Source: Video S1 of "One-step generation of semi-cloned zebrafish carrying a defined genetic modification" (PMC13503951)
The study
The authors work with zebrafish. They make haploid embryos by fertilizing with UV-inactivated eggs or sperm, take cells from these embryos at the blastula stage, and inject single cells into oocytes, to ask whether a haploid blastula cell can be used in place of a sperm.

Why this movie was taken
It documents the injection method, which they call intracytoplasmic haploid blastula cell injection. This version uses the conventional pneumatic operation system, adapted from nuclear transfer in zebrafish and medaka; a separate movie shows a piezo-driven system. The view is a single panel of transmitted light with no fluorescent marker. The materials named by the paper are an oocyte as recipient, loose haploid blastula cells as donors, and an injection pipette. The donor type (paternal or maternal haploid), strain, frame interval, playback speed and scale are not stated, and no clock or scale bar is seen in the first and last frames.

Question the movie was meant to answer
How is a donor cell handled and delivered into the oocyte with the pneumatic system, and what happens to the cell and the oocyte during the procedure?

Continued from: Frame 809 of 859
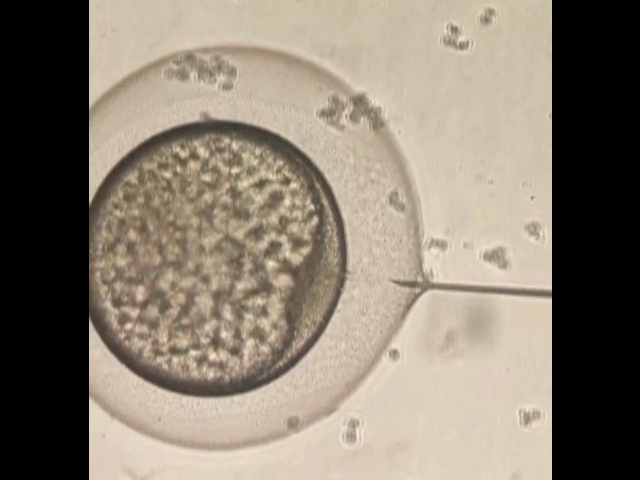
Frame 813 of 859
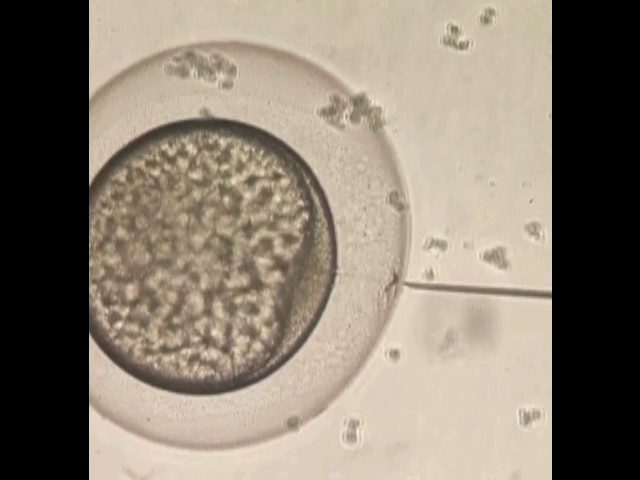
The chorion has released the pipette and snapped back, so both of the egg's barriers are now free of the glass. The outward cone collapses as the tip slides back to the rim, and a moment later the tip is outside. The envelope rounds up, and it and the egg shift back away from the shaft while loose cells on the dish stay put. This fits a stretched elastic shell freed from friction.

A dark, crumpled patch remains just inside the rim where the shaft passed. It is probably the puncture with creased chorion around it. The wrinkled dark spot seen before injection lies beside it, joined by a fold, so the pipette crossed next to that spot and not through it. Drawn-out egg material or donor residue at the patch cannot be excluded. The chorion is acellular, so this damage would not heal as the egg's membrane can.

The egg's margin stays smooth and no yolk spills. A short stub persists at its surface. A faint line runs from there toward the chorion, but a similar faint line lay near there before injection, so it is weak evidence that the strand is unbroken. The yolk's inner border looks smoother, probably from a slight tilt or focus change. No intact donor cell appears outside the egg, but its delivery remains inferred.

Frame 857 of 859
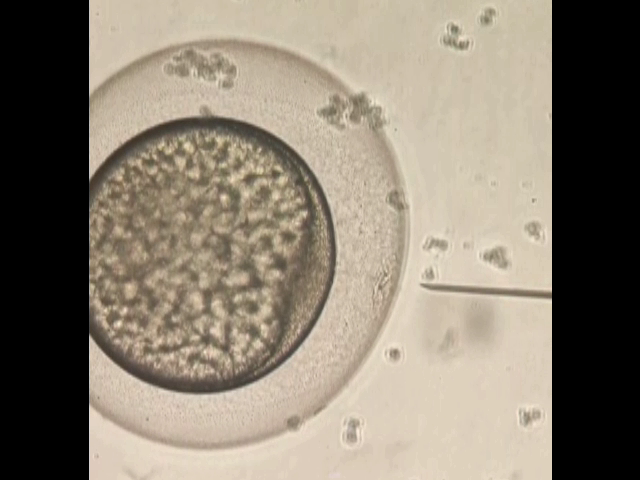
The egg and its chorion finish springing back early in the interval, then stay still. As the pipette clears the rim, both shift slightly away from it. The dark fold linking the puncture to the rim relaxes, so part of the crumpled patch was chorion still being pulled. What remains are two neighbouring marks: the wrinkled dark spot present before injection, back near its original place, and a smaller new wrinkle beside it on the line the shaft took. The new wrinkle probably marks the hole. If the older spot is the micropyle, the pipette bypassed it. The strand and its stub can hardly be made out, so the tether has probably broken or retracted, although a small tilt could hide it.

The egg's margin holds round, with no spill of yolk or ooplasm, so its membrane has very probably resealed. The crescent keeps its thickness and the yolk globules their arrangement, giving no sign of activation streaming in this short time.

No donor cell lies at the tip or in the gap. Taken with the evidence for entry, delivery during the quiet hold is likely, but expulsion was never seen and the dark shaft could still hide the cell. Whether its membrane broke, and whether its nucleus can replace a sperm's, requires later development to show.

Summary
A zebrafish egg normally receives sperm through the chorion's micropyle. Here a pipette substitutes for that route, carrying a haploid blastula cell through the chorion and egg surface. The lifted chorion suggests an already activated egg, though its meiotic stage is unknown.

One loose donor approaches the tip by frame 113, pauses, and is gradually drawn into the pipette over about 119–155, leaving its neighbours undisturbed. The pipette reaches the chorion by 375, dents it (409–419), lets it recover fully, and dents it again (433–445). The egg flattens in steps under a slow push (451–489), rebounds by 525, then flattens again under a faster thrust (529–543). At 545 egg and chorion recoil while the shaft still advances, indicating probable piercing. The tip is drawn back into the ooplasmic pocket (577) and the egg surface is pulled into a cone (611). A further sharp withdrawal frees the egg's hold on the shaft (611–615), and the margin rounds up (719). After a quiet hold from about 615 to 777, the tip leaves the egg by 803 and the chorion by 813. By 857 both barriers have rounded up without visible leakage, consistent with elastic recovery and membrane resealing.

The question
The movie answers partly. It shows handling well: a single donor is selected and very probably aspirated (1–227), brought in by two dents of the chorion and two loads on the egg (409–545), and held shallowly in the ooplasm (615 to about 777). The egg deforms strongly, recoils and regains its outline without visible spillage (545, 611, 803–857).

Expulsion is never visible. The egg entry, quiet hold and absence of a donor outside make delivery likely, but the dark shaft could still hide the cell. The movie cannot show whether the donor's membrane ruptured, its nucleus survived, or the egg used its genome; nothing here tests whether it replaces sperm. In goldfish oocytes, whole injected fin cells lost membrane integrity within a minute [PMC2889862], so rupture after delivery is plausible.

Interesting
1. A wrinkled dark spot in the chorion facing the ooplasm is present before injection and still there at 857. The shaft crosses beside it and leaves a separate new wrinkle. If the spot is the micropyle, which is uncertain, the pipette bypassed it; entry through this spot is unlikely. High-resolution imaging of the chorion before and after injection would identify both marks.

2. The egg surface clings as the pipette retreats, forms a cone (611) and later a pale strand (803), then rounds up. Clinging is well supported; whether it holds to glass or to the folded chorion, whether the strand is membrane or cytoplasm, and whether closure is active, are uncertain. A ragged thread also remains at the egg surface after withdrawal in the paper's piezo movie, where the chorion is pierced before the egg is touched and the egg is dented less. Membrane and F-actin reporters, with calcium removed or myosin inhibited, would test this.

3. The ooplasmic pocket reopens after compression but shows no obvious lasting growth or streaming between 375 and 857. The clip may be too short, or activation may be early or stalled; confidence is low. Timed imaging of calcium, polar body extrusion and blastodisc growth, comparing injected, sham-injected and uninjected eggs, would separate activation from mechanical effects.

